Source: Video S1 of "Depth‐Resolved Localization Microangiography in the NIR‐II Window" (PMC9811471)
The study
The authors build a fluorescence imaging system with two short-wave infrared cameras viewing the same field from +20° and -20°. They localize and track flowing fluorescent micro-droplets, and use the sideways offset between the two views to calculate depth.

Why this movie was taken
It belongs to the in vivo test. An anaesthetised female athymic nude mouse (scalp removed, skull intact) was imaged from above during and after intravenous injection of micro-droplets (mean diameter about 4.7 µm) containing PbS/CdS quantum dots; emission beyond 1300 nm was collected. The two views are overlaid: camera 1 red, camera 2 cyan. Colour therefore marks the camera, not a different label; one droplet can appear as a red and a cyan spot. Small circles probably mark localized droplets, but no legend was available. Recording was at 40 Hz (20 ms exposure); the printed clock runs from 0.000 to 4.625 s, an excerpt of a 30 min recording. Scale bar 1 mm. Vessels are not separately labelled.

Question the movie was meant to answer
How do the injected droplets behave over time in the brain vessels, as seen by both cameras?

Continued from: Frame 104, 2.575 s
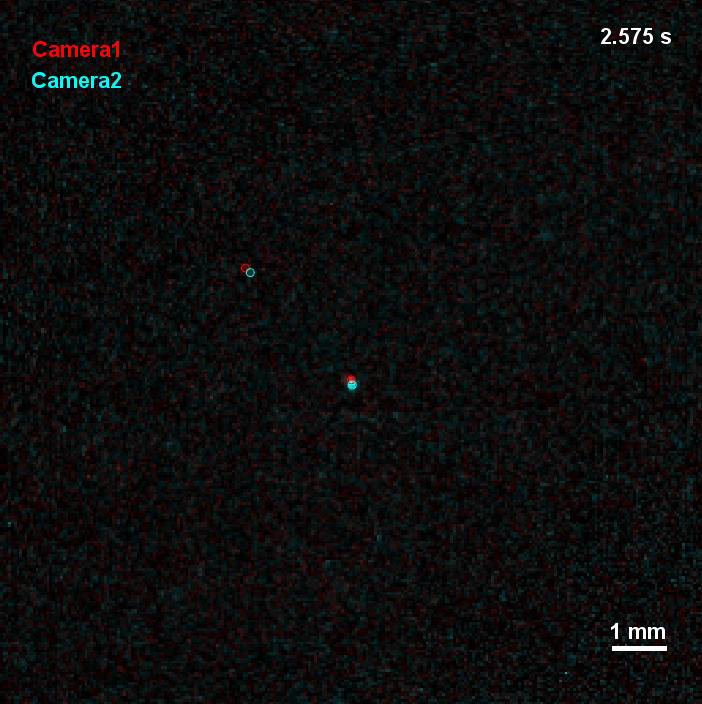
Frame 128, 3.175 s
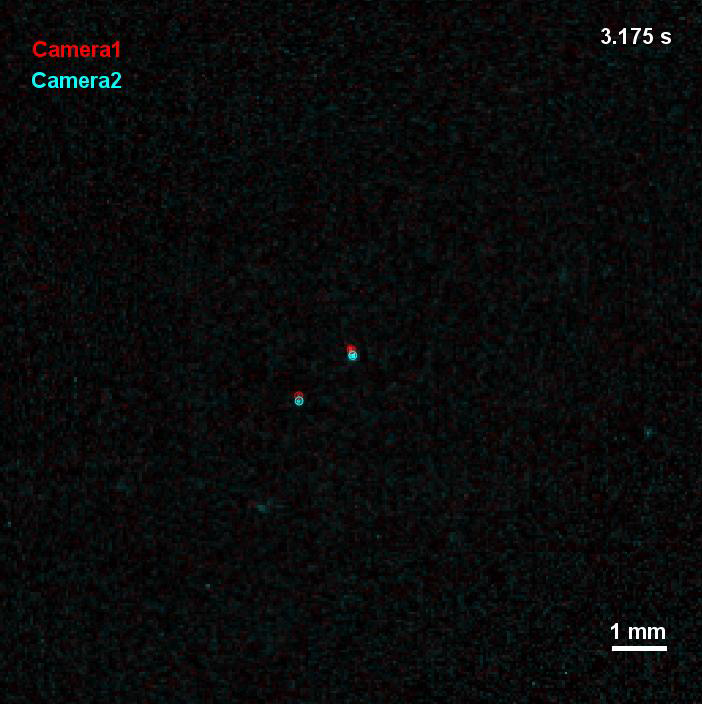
The third droplet has turned back. After stopping at 2.575 s it creeps at about 0.9 mm/s for 0.5 mm in the direction it came from, about 0.06 mm to one side of its incoming track, its view offset still near zero. Steady flow does not reverse within one stream, so it has probably entered a neighbouring vessel with opposite flow; a sluggish layer near a vessel wall is also possible. Capillaries usually twist over such distances, so the straight course argues against the capillary bed.

Farther along that line, droplets converge from both sides. One arrives from far to the side by 2.825 s and speeds up from about 2 to 25 mm/s by 3.000 s while its offset falls from 0.5 to 0.13 mm. The pair I called unconfirmed is real and approaches from the opposite side at about 3 to 11 mm/s until 2.975 s. Veins draining over the curved brain toward a midline sinus would fit both.

Another droplet appears near the third by 2.950 s, covers about 0.6 mm in 100 ms, then nearly stops. A more distant one slows from about 4 mm/s to below 1 mm/s as its offset falls from roughly 0.3 to below 0.2 mm. Arterial blood entering smaller branches could explain both. A pair with a 1 mm offset, marked at 3.075 s, leaves only a fixed spot in camera 2 and is probably a detector fault.

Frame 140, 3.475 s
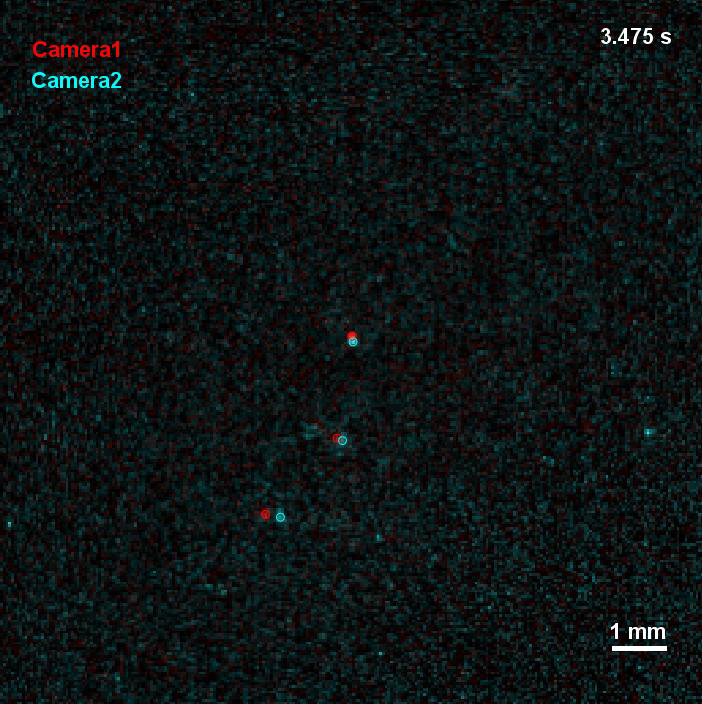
Blood is moving faster again around two of the slow droplets, and both have turned back, so my reading that they were entering ever smaller arterial branches is weakened. The one beside the third droplet now heads back toward the midline line it had moved away from. It gains speed gradually, from about 1 to 3 mm/s by 3.350 s, then jumps to roughly 10 mm/s and falls back below 4 mm/s, its view offset changing only from near zero to 0.1 mm. The more distant droplet, detected again, creeps at about 0.6 mm/s until 3.375 s, then moves at about 3 mm/s back in the general direction it came from while its offset grows from 0.17 to 0.27 mm, reversing its earlier fall and suggesting a depth change.

A hairpin route, from an artery through a short slow segment into a vein leading back, would fit both; so would moving from the vessel wall into faster midstream for the speed alone, but not for the turn. The shared timing hints at a pressure pulse, but the third droplet shows no matching surge.

That third droplet keeps its straight course at about 0.8 mm/s with unchanged depth, so it remains in slow wall flow or a small, straight vessel.

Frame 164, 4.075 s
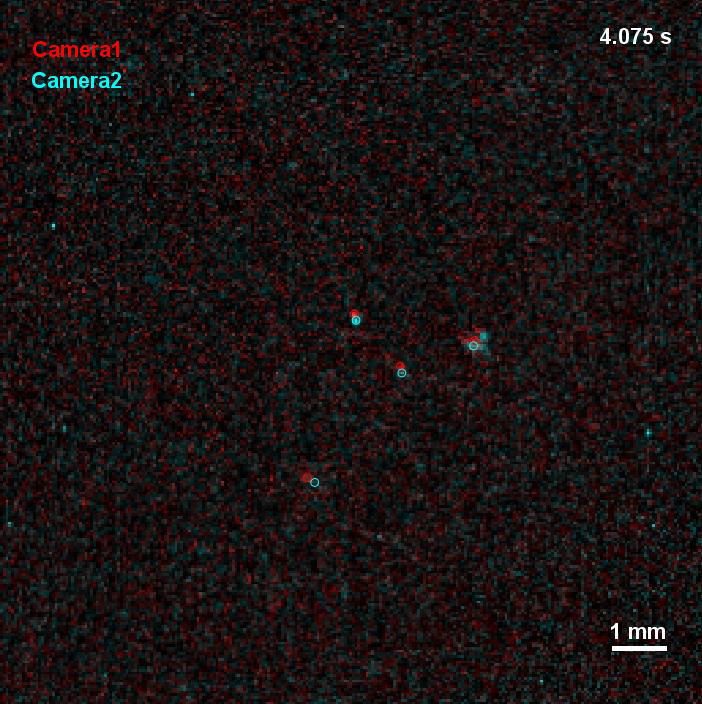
Fresh droplets are reaching the central brain vessels after a lull, while the third droplet stays in very slow flow. From 3.675 to 3.875 s it is the only droplet that can be followed; two other pairs are marked once each. It eases from about 0.8 to 0.5 mm/s, still creeping back along the same line, its sideways view offset near zero. With a little over 1 mm of such creeping, capillary transit looks still less likely, but wall-layer flow and a small straight vessel remain unresolved.

The droplet beside it reaches the midline and turns along it, away from the third; by 3.550 s it is only a smeared haze moving at well over 10 mm/s, so it has probably joined a larger vessel. The more distant one moves at about 2.4 mm/s, its offset rising to roughly 0.35 mm, then vanishes, perhaps deeper.

By 3.975 s, two faint droplets appear to the side. The farther one, with the larger offset of about 0.35 mm, runs inward at around 14 mm/s and catches up with the slower one, which goes at about 6 mm/s, so that by 4.075 s they overlap as a bright cluster. Both are too fast for capillaries. Another droplet moves away from the midline at about 6 mm/s. One more, marked only at 4.075 s, cannot yet be assigned a direction.

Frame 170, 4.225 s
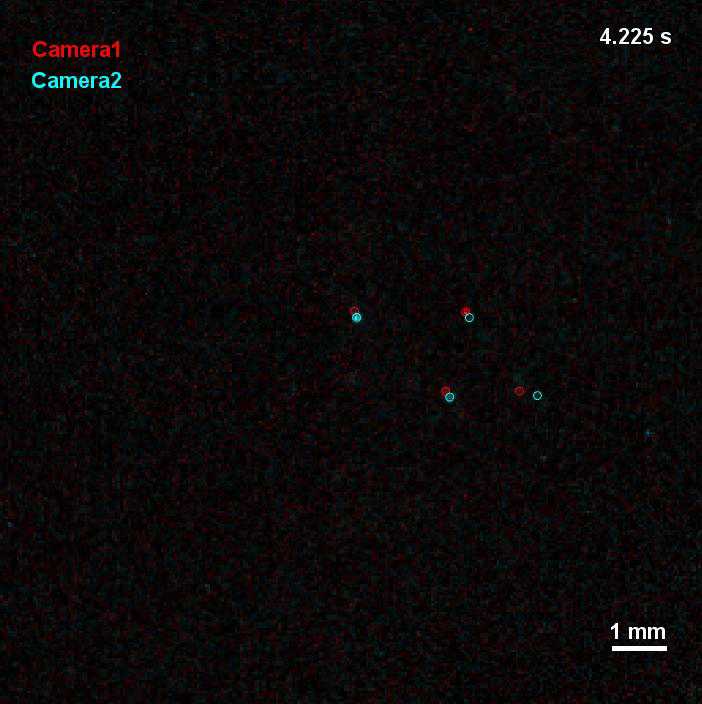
Blood carries droplets in opposing directions through the central brain vessels, with fast and very slow flow close together. The cluster separates into the two droplets that had overlapped. The faster runs on inward at about 20 mm/s, its view offset falling from about 0.17 mm to near zero, and reaches within about 0.3 mm of the third droplet by 4.175 s before it is lost. The slower turns away at 2 to 3 mm/s. Since they arrived separately, at different speeds and offsets, they probably lie in different vessels that overlap in this view. A shared branch point is less likely, so their parting does not count against venous drainage of the faster one.

The third droplet barely moves, at about 0.4 mm/s. A slow wall layer beside fast midstream flow would fit, as would a separate small vessel.

From 4.125 s, another droplet travels outward, averaging about 15 mm/s and slowing to roughly 10 mm/s, so it is probably in a different vessel from the inward one, perhaps an artery running away from the midline. A faint pair farther out, offset about 0.3 mm, also moves outward but has only two detections. The other central droplet slows and fades.

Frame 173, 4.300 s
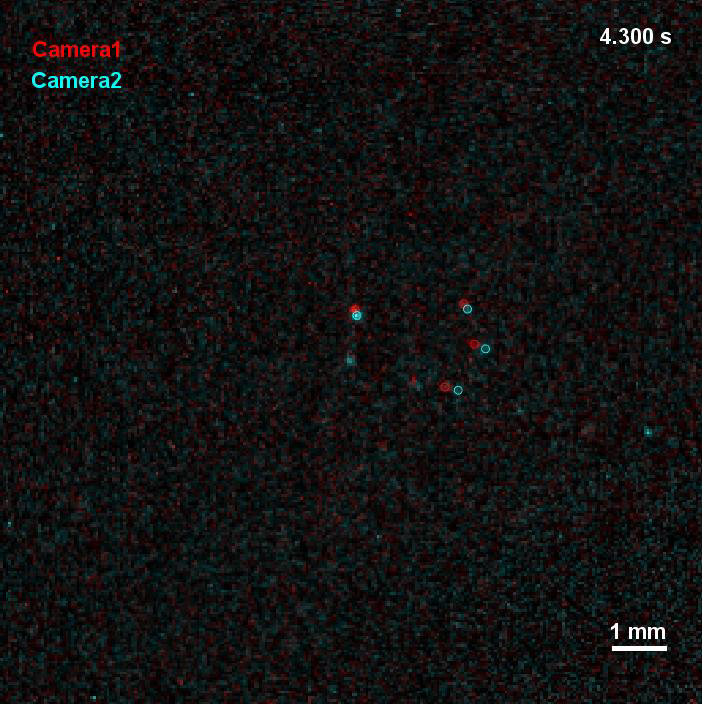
Blood is probably carrying one central droplet from a surface artery down into the cortex. This droplet, probably the outward-moving one, goes about 0.1 mm farther at roughly 5 mm/s by 4.250 s, then shows almost no net sideways travel. Meanwhile its view offset widens in every frame, from about 0.07 to 0.24 mm, which for these camera angles means roughly 0.25 to 0.35 mm of depth. It also fades against background after 4.250 s. If larger offset means deeper, this fits entry into a penetrating arteriole at about 3 to 5 mm/s; rise through a venule would need the opposite sign.

From 4.250 s another droplet runs inward at 10 to 12 mm/s with a steady 0.2 mm offset, so it probably lies in a larger vessel at constant depth. The earlier outward reading of the faint pair remains unconfirmed.

A neighbouring droplet drifts at about 2 mm/s. The third droplet still barely moves, while a faint unmarked trace, seen by one camera at a time, seems to approach it at 4 to 9 mm/s.

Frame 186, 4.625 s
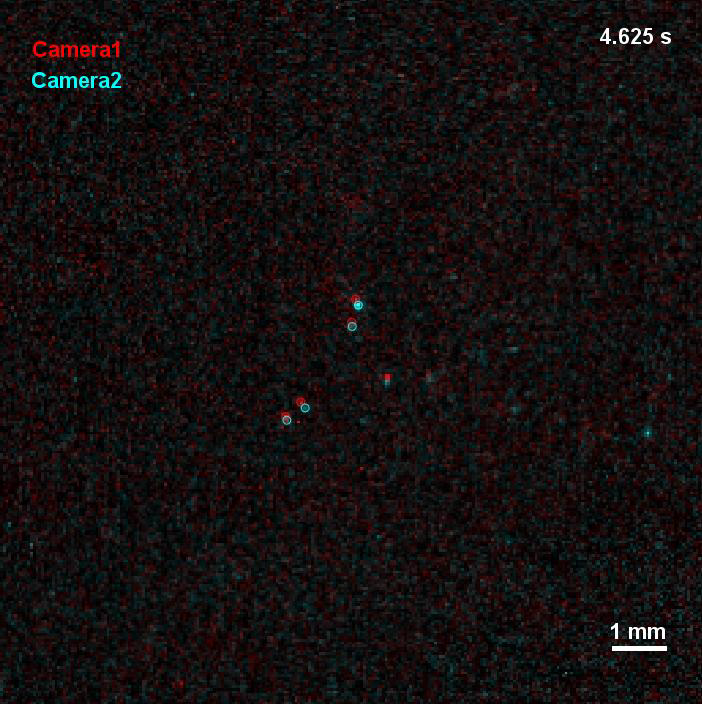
A faster stream of blood runs beside the creeping third droplet in the same direction. The third droplet keeps to its line at about 0.6 mm/s, still heading back the way it first came. The faint trace seen earlier becomes a marked pair by 4.350 s and merges with it by about 4.425 s. From 4.475 to 4.625 s a second droplet follows almost the same path at 6 to 7 mm/s, its view offset near zero from 4.500 s like the third's. Slow flow at the wall and faster flow midstream in one larger vessel, perhaps a venous sinus, would fit; so would a separate small vessel, in brain or skull, lying over the faster one. Signal farther along the line was already there while the first of these was still approaching, so it is a further droplet; it lingers until about 4.525 s and then moves on the same way at around 6 mm/s.

Two droplets on the far side of this line move away from it at roughly 3 to 10 mm/s, while another approaches it at about 4 mm/s, so not all nearby vessels drain into it.

The neighbouring droplet still drifts at about 2 mm/s. The supposed diving droplet is not detected again, so its descent remains unconfirmed.

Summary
Blood carries sparse droplets through the mouse brain, where surface arteries feed penetrating arterioles and capillaries, and veins return the blood to sinuses. Each droplet reports local flow; the offset between views reports relative depth. Offsets are smallest along one central line and grow outward in all directions, as expected of a domed brain with its midline there, so a larger offset probably means deeper.

A central droplet moving at about 13 mm/s by 0.050 s slowed, changed depth and nearly stopped from 0.150 to 0.700 s, then accelerated to 17 mm/s by 0.925 s and briefly about 45 mm/s. Another ran back along the same line from 0.975 to 1.375 s. A third left 8–9 mm/s flow, probably sank 0.2–0.4 mm by 1.400 s, crept, rose again by 1.825 s and ran to the midline at 8–9 mm/s. It travelled down that line, stopped at 2.575 s, and crept back at roughly 0.4–0.9 mm/s to the end. Others converged on the midline from both sides by 3.000 s, one reaching 25 mm/s, and more arrived from 3.975 s. Vessel types remain inferred.

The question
Partly. Droplets appear singly or in small groups, move with blood at speeds from below 1 to about 45 mm/s, slow, stop briefly, restart, turn back and change depth. Paired detections at 1.825 and 3.475 s show both cameras following the same droplets, and the offset falling to near zero by 2.125 s shows depth information changing along a route. Marked pairs average one or two per frame in the first two seconds and three or four after 4.0 s, with up to seven marks at 4.575 s, some perhaps false. So few droplets cannot establish a lasting rise. The excerpt covers 4.6 s of 30 min, with injection time unmarked, so it cannot show first arrival, clearance or lasting blockage. Gaps, false matches and uncertain identities limit individual histories.

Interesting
1. One line carries blood both ways. The third droplet reverses at 2.575 s and creeps back about 0.06 mm beside its own track, while faster droplets run both along it (6–7 mm/s, 4.475–4.625 s) and against it (1.075–1.250 s). Paired or stacked vessels with opposite flow are likeliest (moderately sure). Two slower readings remain: a wall layer, since red-cell flow drives platelet-sized particles to tube walls (PMC8539585), or a skull vessel, since these flow more slowly than brain vessels (PMC9797555). Test: map accumulated tracks by depth and direction.

2. Two droplets leave fast flow, change depth, linger about 0.4–0.6 s, return to their earlier depth and speed up (0.050–0.775 s and 1.325–1.925 s). Passage from artery through capillaries to vein would do this; a brief plug by the droplet or a white cell could lengthen the pause. Moderately sure, since both were followed without a break. Test: label arteries, calibrate depth and compare many transits, with smaller droplets as controls.

3. Droplets from both sides speed up toward the midline as their offset falls (2.825–3.000 s), as veins draining to the superior sagittal sinus would. Low to moderate confidence, because an artery carried the fastest flow in another mouse study (PMC9191662). Test: image the sinus and arteries with the same tracks.

